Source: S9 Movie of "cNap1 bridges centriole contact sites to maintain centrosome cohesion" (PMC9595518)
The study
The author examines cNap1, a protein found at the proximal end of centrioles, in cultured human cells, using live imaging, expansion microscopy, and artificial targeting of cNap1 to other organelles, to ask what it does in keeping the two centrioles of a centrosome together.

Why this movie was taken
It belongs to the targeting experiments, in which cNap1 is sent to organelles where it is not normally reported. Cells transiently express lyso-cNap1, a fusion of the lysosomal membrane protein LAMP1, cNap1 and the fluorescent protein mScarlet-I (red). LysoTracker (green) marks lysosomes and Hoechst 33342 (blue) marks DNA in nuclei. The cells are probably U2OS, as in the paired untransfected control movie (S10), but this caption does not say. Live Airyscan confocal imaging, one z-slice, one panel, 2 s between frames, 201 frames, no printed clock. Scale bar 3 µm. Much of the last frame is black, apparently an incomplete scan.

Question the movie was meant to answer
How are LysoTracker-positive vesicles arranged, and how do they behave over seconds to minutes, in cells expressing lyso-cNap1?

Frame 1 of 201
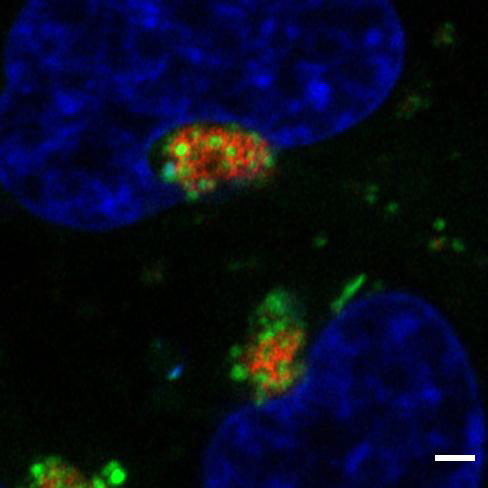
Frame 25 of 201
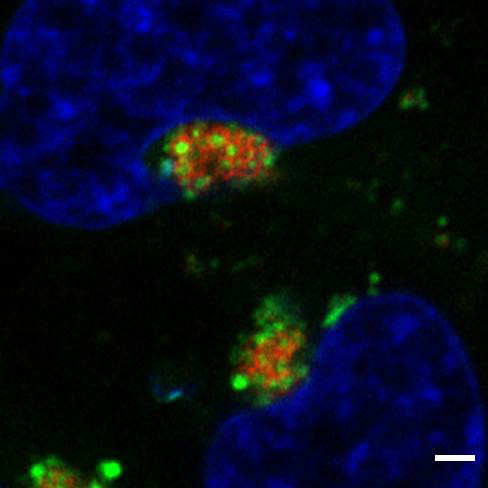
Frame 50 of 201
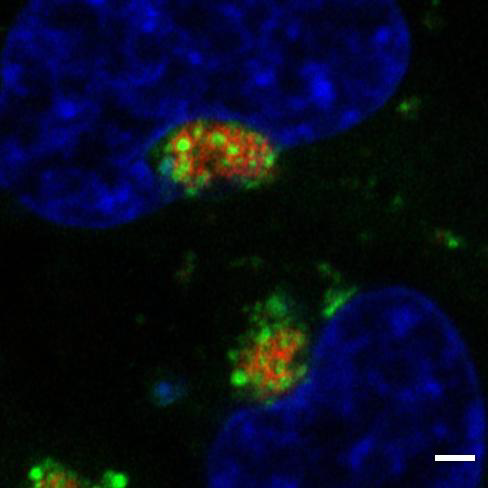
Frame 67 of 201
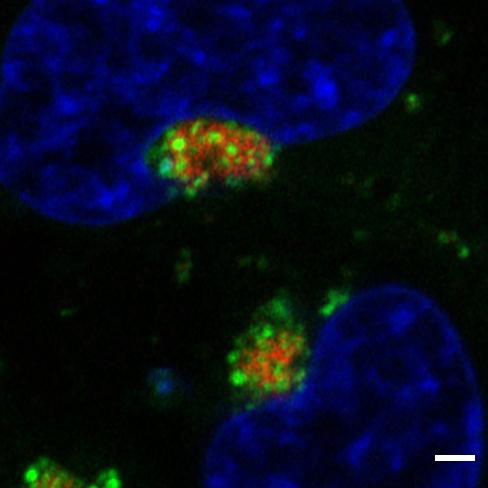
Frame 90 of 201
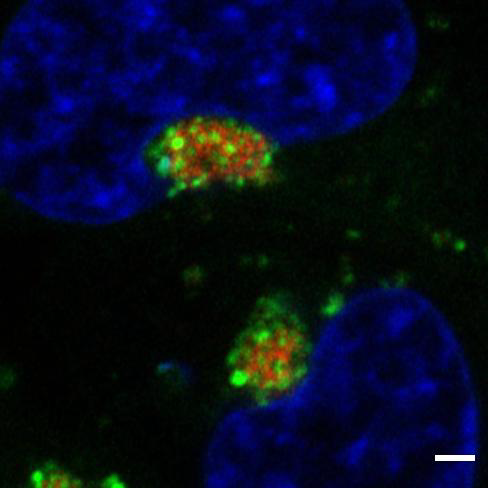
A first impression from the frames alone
Lysosomes look sorted into a lyso-cNap1-rich core and a LysoTracker-bright, lyso-cNap1-poor rim and lobe. In the lower cluster the lyso-cNap1 meshwork fills a compact core. LysoTracker-bright vesicles with little fusion protein cover its edge and make up the adjoining lobe. The boundary holds through frame 200 with little visible intermixing. The indentation cluster also has fusion-poor vesicles along its cytoplasmic edge. An adhesion-based system could sort this way, with the most adhesive members inside and the weakest outside, as in differential adhesion of cells. Applying that idea to organelles is my inference. Alternatives are late arrival of newly formed lysosomes, two endolysosomal populations, or bright lumens at the edge simply being easier to see.

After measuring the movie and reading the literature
Sticky-protein-rich core inside clustered lysosomes
In the two complete clumps of lysosomes glued together by the centriole protein cNap1 in this one movie, the glue is richer inside than at the edge, all round in one clump but not on the nuclear side of the other, and the movie does not show how this arose.

The tests that would decide this cannot be run here: fusion per membrane area in 3D, LAMP1-mScarlet-I in an equally packed cluster, and filming from onset. What follows is a distribution, not a mechanism.

Cells carry cNap1 on lysosomes by a LAMP1 fusion, and their lysosomes form compact masses beside the nucleus. In 2 of 2 complete clusters, red per green is lower at the rim than in the core. The contrast is strong in the lower one: its rim has about a quarter of the core value, on all sides, and its adjoining lobe about an eighth. In the upper one the rim is about half the core, and its nucleus-facing side is hardly poorer at all. So a closed fusion-poor shell is seen in one cluster, not both.

Geometry matters. Simulated packed vesicles with equal coats also show less red around edge vesicles, and more on their inward faces. Several of my per-vesicle values, especially in the upper cluster, lie near that null, so I withdraw them as proof of unequal loading. The area-based ratio survives: equal coats give a nearly flat profile beyond the outermost 0.3 um, and the rim stays poorer after allowing for lost black level. Colour is contrast-scaled and chroma half-resolution, so folds are approximate.

The rim is not LysoTracker-bright; it is slightly dimmer and looks green because red is missing. The layout is stable: 30 long-tracked vesicles keep their ranking in surrounding red, while the green pattern shifts. Joining or sorting was not seen.

The leading inference is unequal loading with arrest. Coating grows with expression, the dispersed LAMP1-mScarlet-I control already varies in colour, and free vesicles here are poorer than an equal coat predicts. A rival is cNap1 collecting in interior gaps; one mito-cNap1 cluster also has a rich interior. Differential adhesion is possible but untested.

The source reports coating, honeycomb grouping and slowing, not this distribution, in the passages read. Its Fig 5E and 5H cells do not clearly show it, so it may not be typical. The nearest opened work is subphases of synaptophysin and ATG9A vesicles in synapsin condensates (PMC9884207). What remains new is small: uneven cNap1 within two lysosome clusters.

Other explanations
1. cNap1 gathers at contacts and gaps inside clusters, 25%. FOR: red is locally anticorrelated with organelle signal in both lysosome cores (-0.17 to -0.29) and weakly in S11 (-0.10 to -0.26); mito-cNap1 has the same rich interior. AGAINST: a membrane coat gives that too. Inward/outward red at the rim (1.8, 2.7, 3.1 lower; 3.9, 2.9, 2.4 upper) is not diagnostic: equal coats give 1.76 and a lightly coated rim 4.10. The lobe is packed yet red-poor.
2. True differential-adhesion sorting, 12%. FOR: core-rim geometry. AGAINST: present from frame 1, no sorting seen, ranks frozen, one cluster not poor on all sides; adhesion never varied.
3. Red-rich non-acidic LAMP1-fusion membranes (Golgi/TGN), 8%. FOR: juxtanuclear. AGAINST: red surrounds green lumens. No marker.
4. Geometry, blur or display, 10% as whole cause. FOR: explains part of the per-vesicle fall. AGAINST: not the lobe or lower rim, even with offset added.

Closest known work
PMC9884207 (opened) is nearest: in COS7 cells synaptophysin and ATG9A vesicles separate into distinct subphases within synapsin condensates, with more synapsin in the synaptophysin subphase. Same: protein-glued vesicle clusters with unequal glue and segregated regions. Differs: two defined vesicle classes, liquid and exchanging. What is left as new: an uneven cNap1 distribution, interior over edge, in lysosome clusters, seen in 2 clusters.
PMC9595518 (source, opened): same clusters; distribution not described.
Search openings only, not opened: PMC7801664 (synapsin plus synaptophysin vesicle clusters); PMC10990177 (lysosome heterogeneity); PMC13193097 (new LAMP1 in vesicles before fusion with acidic lysosomes); PMC9568670 (mitofusin variant tethers mitochondria in perinuclear clusters).

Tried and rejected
LysoTracker-bright rim: rejected. Inward-outward asymmetry and depth-red rank correlation as evidence of unequal coats or contact-only coats: withdrawn after the null. Equal coat plus blur as the whole cause: rejected for the lower cluster and lobe, and only partly for the upper cluster. Lost black level: shrinks but does not remove the contrast, up to 30 units. Bleaching: does not make the contrast. Repeated frames: none. First simulation too small and noisy; one array error rerun. Not runnable here: 3D per-membrane loading, LAMP1-mScarlet-I clusters without cNap1, assembly from onset. Literature searches found nothing closer.

